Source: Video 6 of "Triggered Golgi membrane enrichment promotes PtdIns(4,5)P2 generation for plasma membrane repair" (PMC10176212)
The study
The authors puncture the large syncytial epidermal cell hyp7 of living young adult C. elegans with a microinjection needle, film the damaged plasma membrane, and test how phosphoinositide lipids, the enzymes that make them and the Golgi apparatus behave during repair.

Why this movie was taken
It follows two lipid reporters together in the same needle-wounded animal, without drug or RNAi treatment. Both are expressed in the epidermis from the col-19 promoter. mKate2::P4M (red, top left) reports PtdIns4P, and PH::GFP (green, top right) reports PtdIns(4,5)P2; PtdIns4P is the precursor of PtdIns(4,5)P2. The merged view is bottom left, and a clock (h:min:s) is in the otherwise black bottom right. Single-plane confocal images, one per 60 s, with the clock running from 5 min to 1 h 34 min, apparently time after wounding. The wound is not labelled in the frames. Scale bar 10 µm.

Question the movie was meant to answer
Does either lipid signal change around the wound over time, where and when, and how do the two markers compare with each other?

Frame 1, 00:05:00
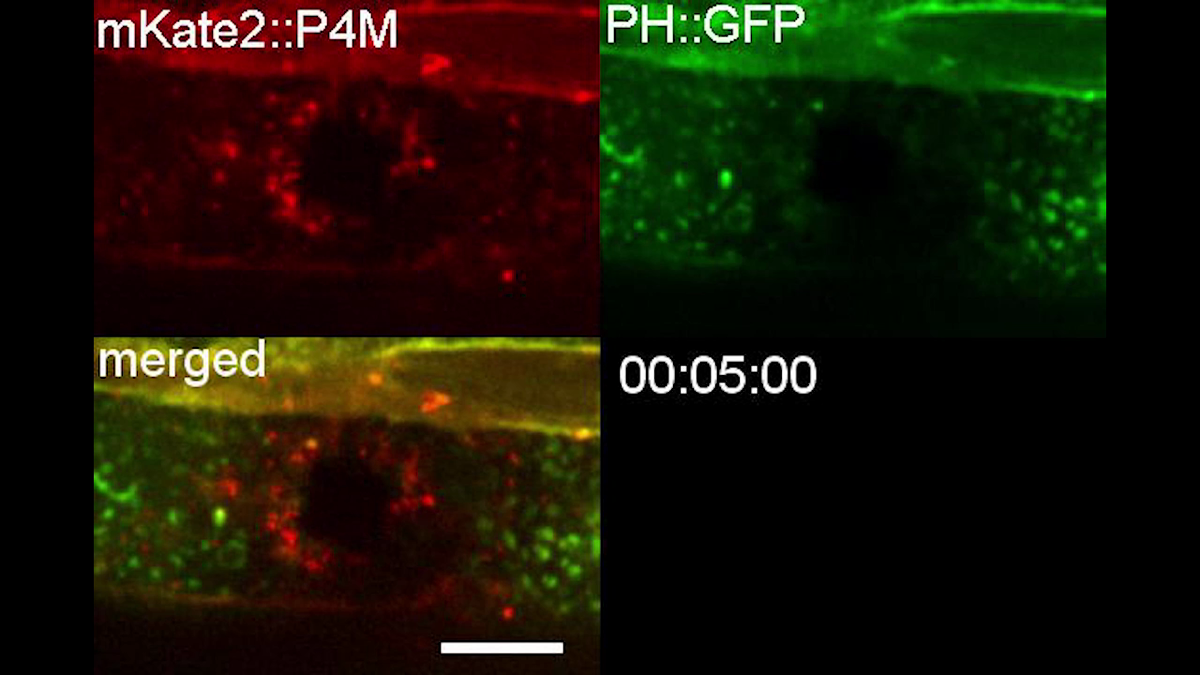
The large syncytial epidermal cell hyp7 has been punctured and, five minutes on, its two phosphoinositide pools are already arranged differently around the injury. In hyp7 many nuclei share one cytoplasm beneath the cuticle, so a hole threatens a large part of the animal's skin and must be sealed with membrane. PtdIns4P, known from other cells mainly at the Golgi, plasma membrane and some endosomes, is phosphorylated by PIP5 kinases to PtdIns(4,5)P2, a plasma-membrane lipid that recruits actin regulators and exocytic machinery. The experiment asks whether either lipid builds up at the wound, and in what order.

The wound is probably the round area, 7–8 µm across, that lacks both reporters. PtdIns4P-positive puncta and small clusters flank it in a broken ring, perhaps Golgi elements or other vesicles. PtdIns(4,5)P2 forms no such rim: PH::GFP is weak next to the hole, and its puncta and small ring-like compartments lie farther out on both sides. Both reporters label the neighbouring, probably thicker lateral epidermis and its bright membrane borders. There is no pre-wound frame, but an unwounded animal of this study has scattered P4M puncta and no comparable ring, so the PtdIns4P structures were probably gathered here within five minutes. The weak PH::GFP could reflect lipid loss, displaced membrane or a surface out of focus; after laser wounds in hyp7, a PtdIns(4,5)P2 reporter also vanishes briefly from an area larger than the wound [PMC7043892].

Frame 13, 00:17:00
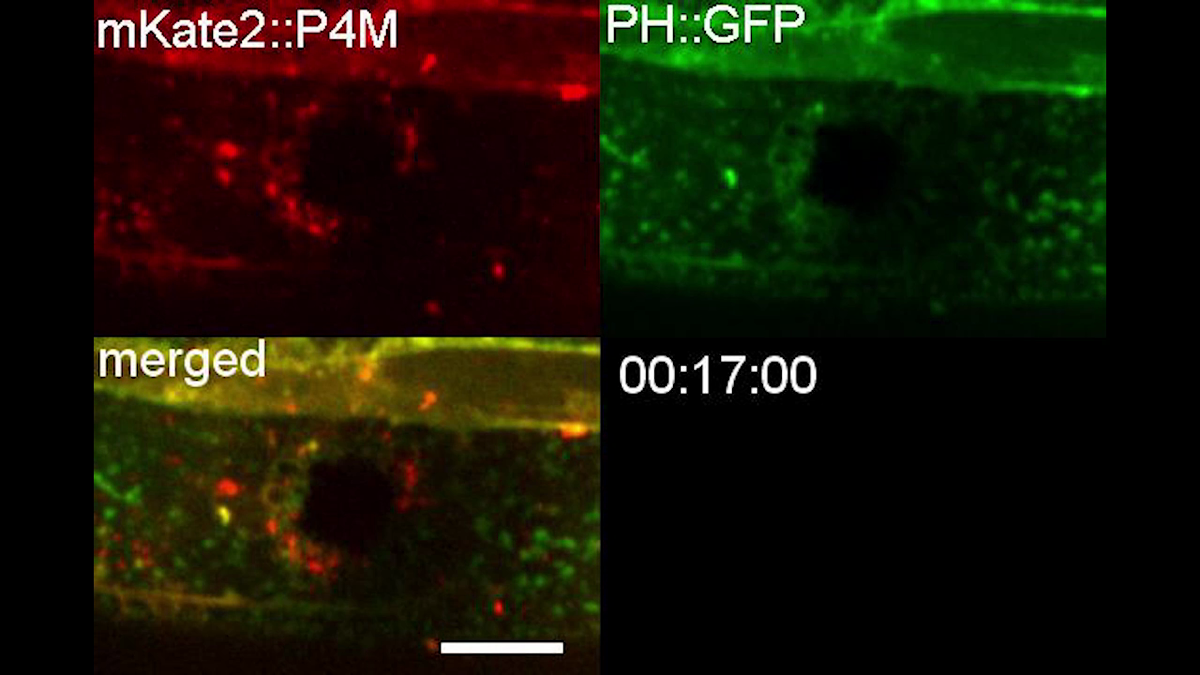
The wound edge is beginning to gain PtdIns(4,5)P2 where PtdIns4P-positive structures were already gathered. By about 15 min PH::GFP outlines a faint lacework of ring-like membranes along one flank of the hole, clearer at 17 min, intermingled with the P4M puncta and overlapping them only in part. PtdIns4P preceding PtdIns(4,5)P2 at the same site fits local conversion by a PIP5 kinase, but delivery of membrane already carrying PtdIns(4,5)P2 would look similar. The rings could be vesicles or infolded plasma membrane.

The P4M puncta persist on that flank and strengthen slightly at its lower corner, but have thinned on the opposite side to about half, so the PtdIns4P rim is now more lopsided. The hole itself has not narrowed. Weak PH::GFP signal has also spread into the dim zone around it, while the distant PtdIns(4,5)P2 compartments look less distinct. A slow focus shift may contribute, since a line along the far side of this thin band of epidermis, probably where it meets a thicker ridge of the same syncytium, also emerges, mainly with PH::GFP.

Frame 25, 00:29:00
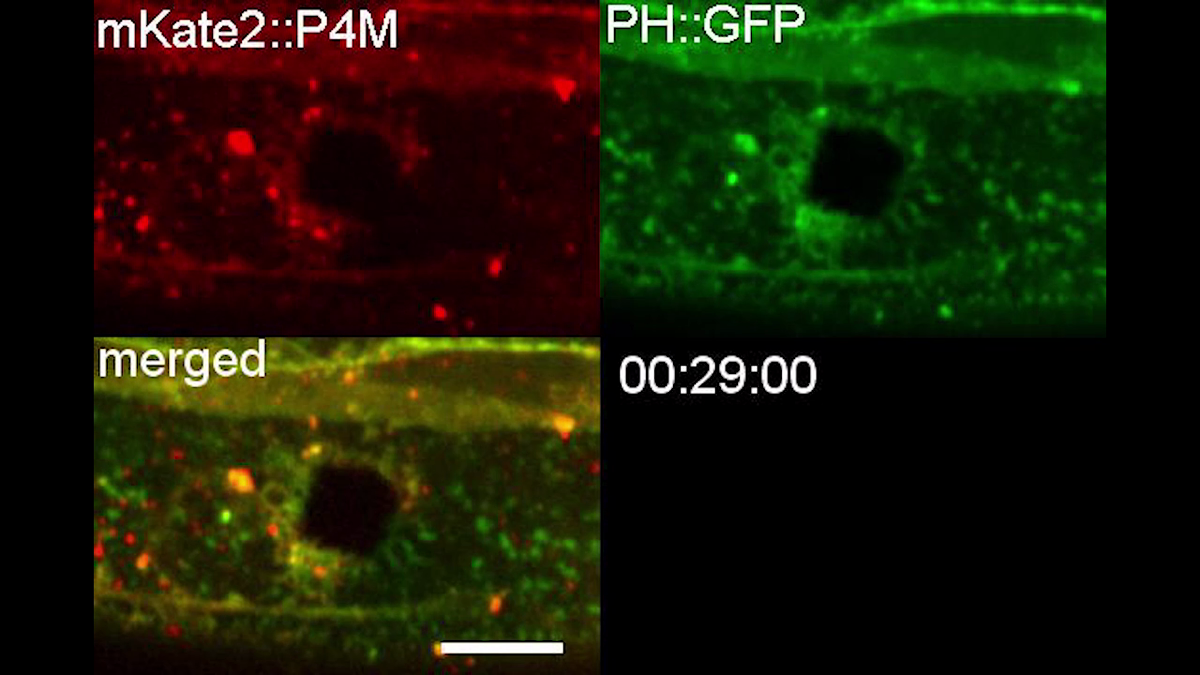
Hyp7 is now concentrating PtdIns(4,5)P2 along the wound edge without using up the PtdIns4P already there. PH::GFP strengthens steadily on the flank with the ring-like membranes, and from about 21 min most strongly in a patch at its lower corner, where P4M puncta had clustered. The brightest P4M puncta hold their level, and a more diffuse P4M signal rises between them, so mean P4M around the rim climbs by about 1.6-fold against about 2.7-fold for PH::GFP. PtdIns(4,5)P2 therefore gains faster, as a PIP5 kinase acting on a replenished precursor pool would produce, but arrival of membrane carrying both lipids could also contribute.

Across the hole, where PH::GFP had been weakest, short PtdIns(4,5)P2-positive streaks appear by about 23 min, many pointing toward the wound. They may be membrane tubules or folds under tension. PH::GFP also rises more widely in hyp7, so refocusing probably adds to the gain, though the corner patch stands out above it.

Away from the edge, one P4M punctum roughly doubles in area and gains PH::GFP, while its smaller neighbour loses most of its P4M between 21 and 23 min yet keeps its PH::GFP in place. That compartment was therefore not simply absorbed by fusion; it may have converted or shed its PtdIns4P. The hole becomes more angular but no smaller, so lipid remodelling is not yet accompanied by visible closure.

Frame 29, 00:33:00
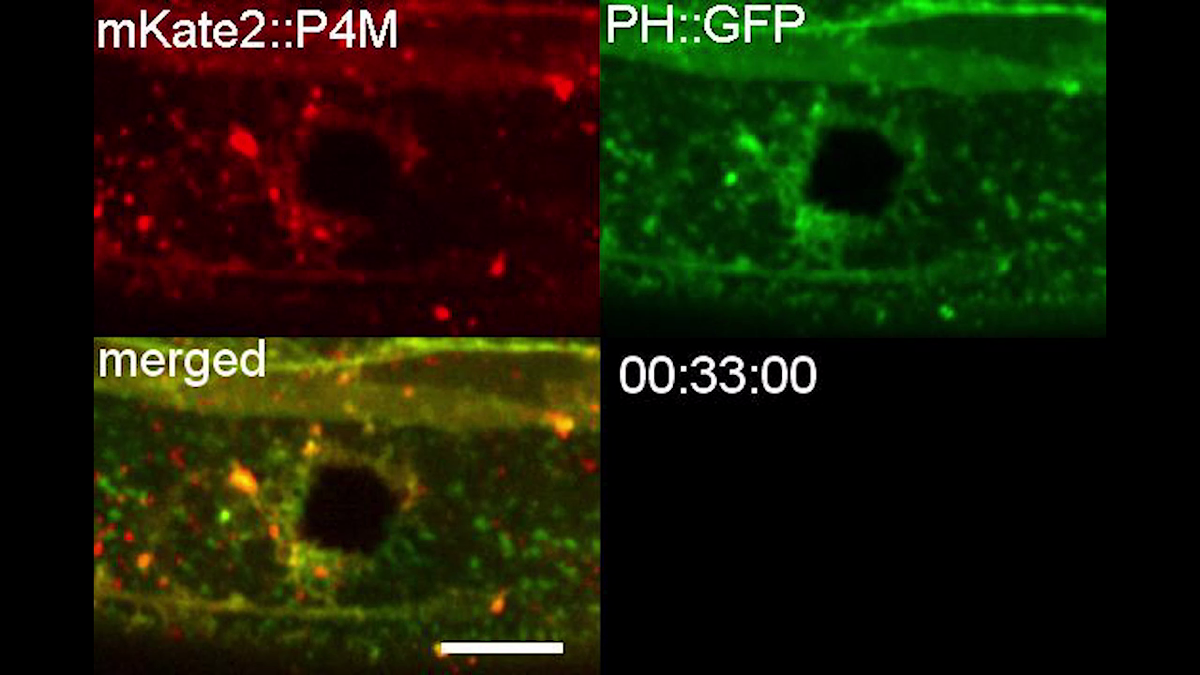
Hyp7 keeps its PtdIns(4,5)P2-rich patch at the wound's lower corner, while membrane just outside the edge is being reshaped. The large body carrying both lipids, compact at 29–30 min, is drawn out by 31 min into a tapered shape aimed at the wound flank. By 33 min a thin strand in both channels seems to run from its tip into the lacework there. Directional pulling fits this better than swelling, perhaps by actin or microtubule motors or by tension in attached membrane, but neither force is labelled. It could bring membrane to the wound, though the body has not visibly merged with the edge.

Beside the strand, the clearest PtdIns(4,5)P2-lined ring loses its round outline, as if squeezed or collapsing into the mesh. The rapid PH::GFP gain around the rim slows sharply after 29 min, while P4M keeps rising slowly and becomes clearer along the upper edge without any rise inside the hole. The two lipids are thus no longer increasing at very different rates, and PtdIns4P shows no sign of being exhausted. The hole has not measurably narrowed.

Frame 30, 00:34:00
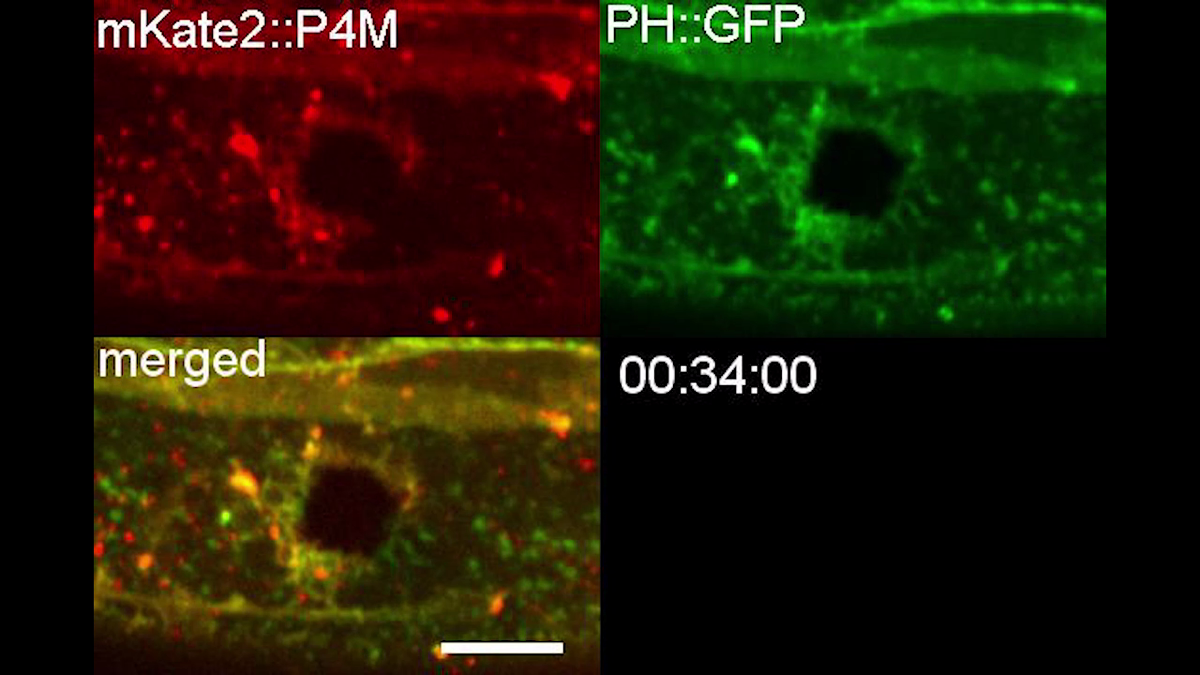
Hyp7 holds its wound-edge arrangement over this minute, with no visible step toward closure. The tapered body carrying both lipids still points at the flank and keeps its thin trailing strand without shortening or emptying into the lacework. Any pull on it is therefore slow or balanced by resistance, and the strand looks more like a tether or stable tubule than a vesicle in the act of fusing. The PtdIns(4,5)P2-rich corner patch and the P4M puncta within it also stay in place, as expected if these membranes are anchored in a mesh rather than diffusing freely.

P4M looks slightly brighter along the upper edge and flank, but its signal rises by the same amount inside the hole and across distant epidermis, so this is a detection shift rather than new PtdIns4P. Measured against the level inside the hole, the PtdIns4P rim is unchanged over this minute.

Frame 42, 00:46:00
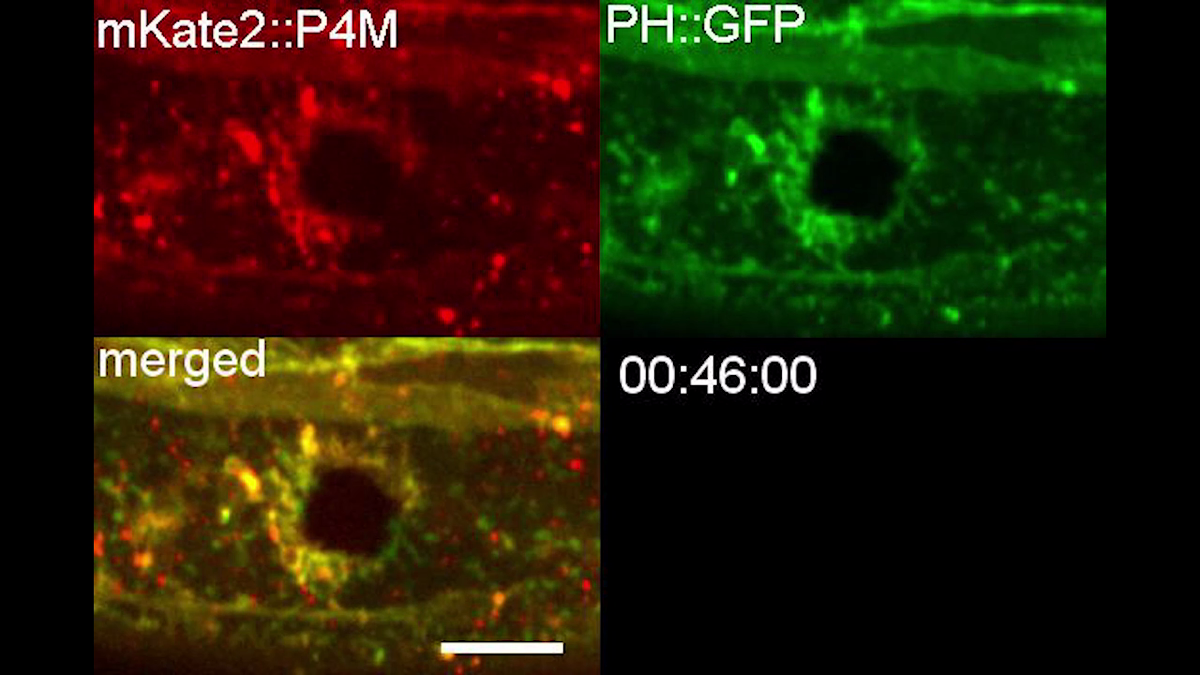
Hyp7 now gathers both lipids into a denser collar on the wound flank, with PtdIns4P and PtdIns(4,5)P2 rising together by roughly a quarter around the rim. P4M puncta that were scattered at 34 min gradually join into a nearly continuous band from the flank to the lower corner, and a cluster at the upper end of the flank enlarges. Both overlap PH::GFP more closely. A parallel rise weakens simple consumption of PtdIns4P; continued supply or local synthesis could sustain both pools, as could crowding of membrane that carries them.

PtdIns(4,5)P2 also rims the opposite side more fully, and its short streaks there now look like spokes meeting the edge. PH::GFP in the lateral epidermis dims slightly meanwhile, so the gain is not a general brightening. The tapered body lengthens at both ends, from about 3.0 to 3.4 µm, and its PH::GFP shifts about half a micrometre toward the wound, but it does not empty into the flank. Well away from the wound, along hyp7, a diffuse patch carrying both lipids appears by about 40 min and spreads, so remodelling is not confined to the edge. The hole looks rounder, perhaps from more even edge tension, but is scarcely smaller.

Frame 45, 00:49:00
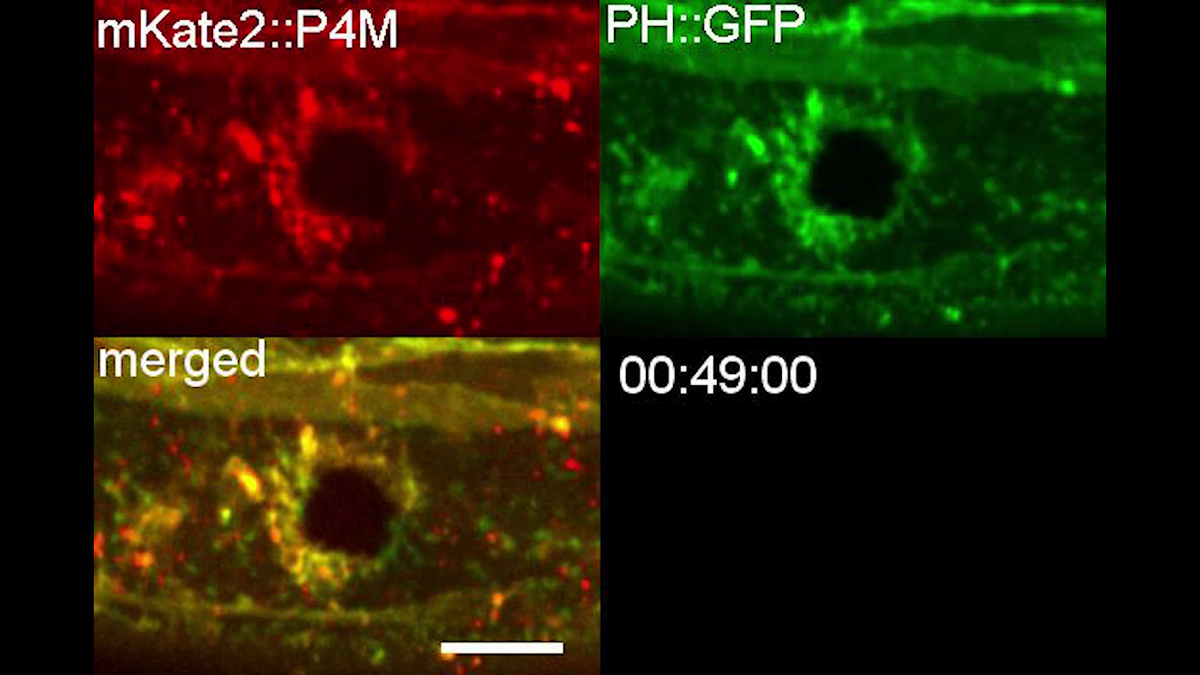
Hyp7 holds its two-lipid collar nearly steady over these three minutes, changing by only a few per cent in either lipid, too short a span to tell whether the build-up has paused. The P4M band and the PH::GFP lacework still overlap from the upper cluster down the flank to the lower corner. PtdIns(4,5)P2-positive spokes remain on the opposite side, where P4M is much weaker. With neither lipid visibly replacing the other, the collar could reflect supply that slightly exceeds removal or slowly exchanging membrane held in place; reporter levels cannot separate these.

The larger P4M bodies away from the wound, including the tapered one, also stay put. The collar is therefore not being fed by visible movement of these bodies, although small or fast carriers could be missed at one image per minute. At the lower corner the P4M puncta blend slightly, too little to call fusion. The hole keeps its size, so a stable lipid-rich rim has not yet produced visible closure.

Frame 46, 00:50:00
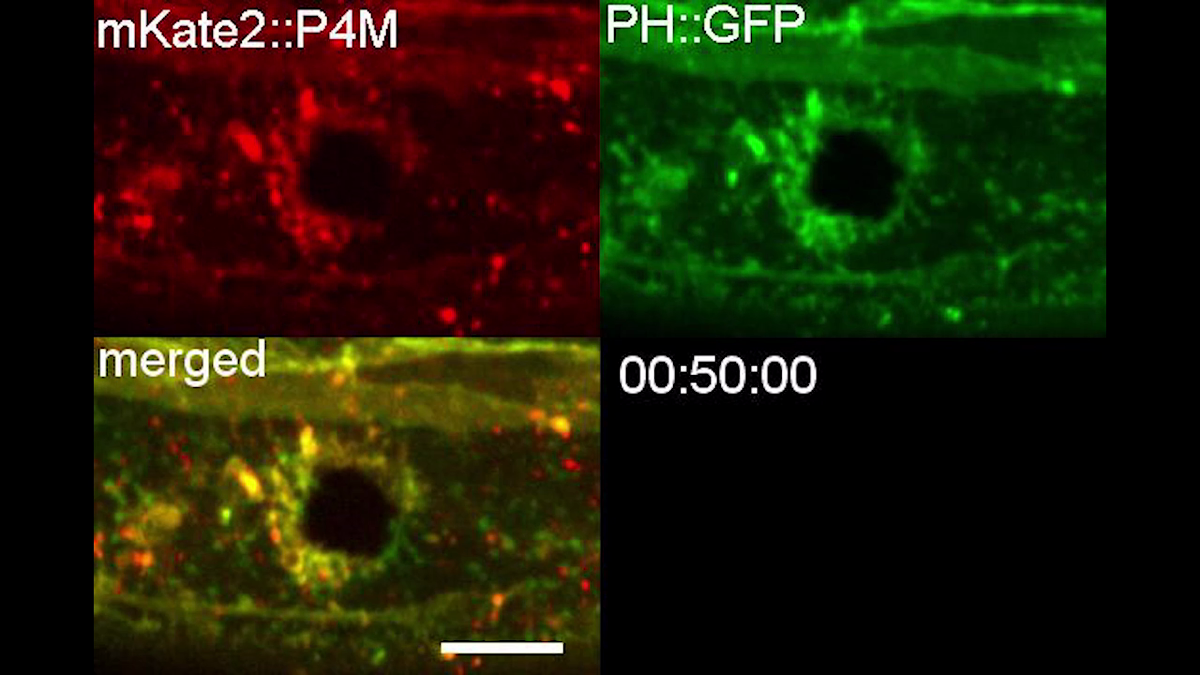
Hyp7 keeps its wound collar unchanged over this minute, with no visible step in lipid conversion or closure. The P4M band still runs from the upper cluster down the flank to the lower corner, overlapping the PH::GFP lacework, and the PtdIns(4,5)P2-positive spokes still meet the opposite edge. P4M looks slightly dimmer at the rim, but it dims as much inside the hole and in distant epidermis, so this is probably a detection shift rather than PtdIns4P being consumed.

Individual P4M puncta on the flank and the small loops at the lower corner keep their places from one minute to the next. These compartments are therefore probably held in the rim, perhaps by cytoskeleton or by continuity with the edge membrane, although lipids could still exchange through them unseen. The corner puncta remain separable, so their slight blending at 49 min was not a step toward fusion.

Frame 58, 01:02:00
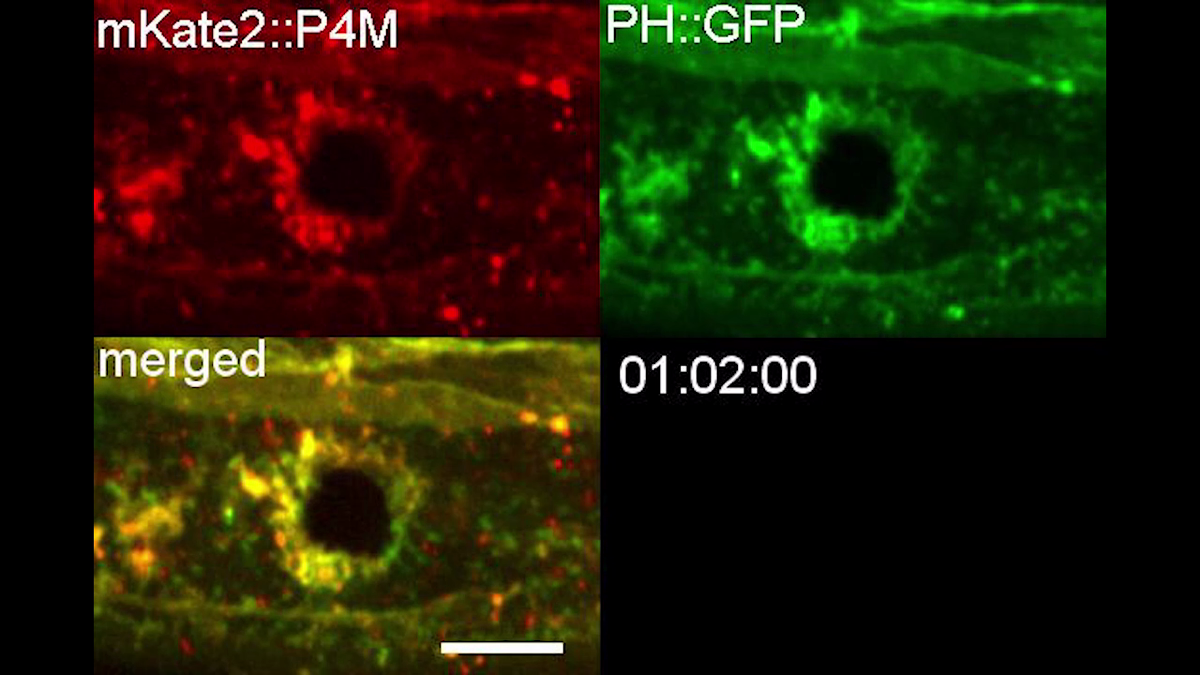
Hyp7 is loading and packing its wound collar: P4M and PH::GFP each rise by about a quarter to a third around the rim, most on the flank and at the lower corner. The loops at that corner draw into a compact cluster by about 56–58 min, positive for both reporters, and it stays in place to 62 min. PtdIns4P therefore keeps rising where PtdIns(4,5)P2 is strongest, as expected if supply keeps pace with conversion, although crowding of existing membrane would also raise both signals.

Across the hole, the separate PtdIns(4,5)P2-positive spokes give way to a smoother, more continuous rim, and P4M rises there too but stays weaker. That edge has moved slightly inward, trimming the hole's width by at most a tenth but not its height. Membrane addition or actin-based tension could do this, as could a small focus shift.

The tapered body shortens and shifts toward the flank, and from about 58 min the gap between them fills in both channels, so by 62 min they are nearly continuous. This partly revives it as a possible donor, though contact is not proof of merger. Both reporters also strengthen in a branching cluster far from the wound, so lipid remodelling is not confined to the collar.

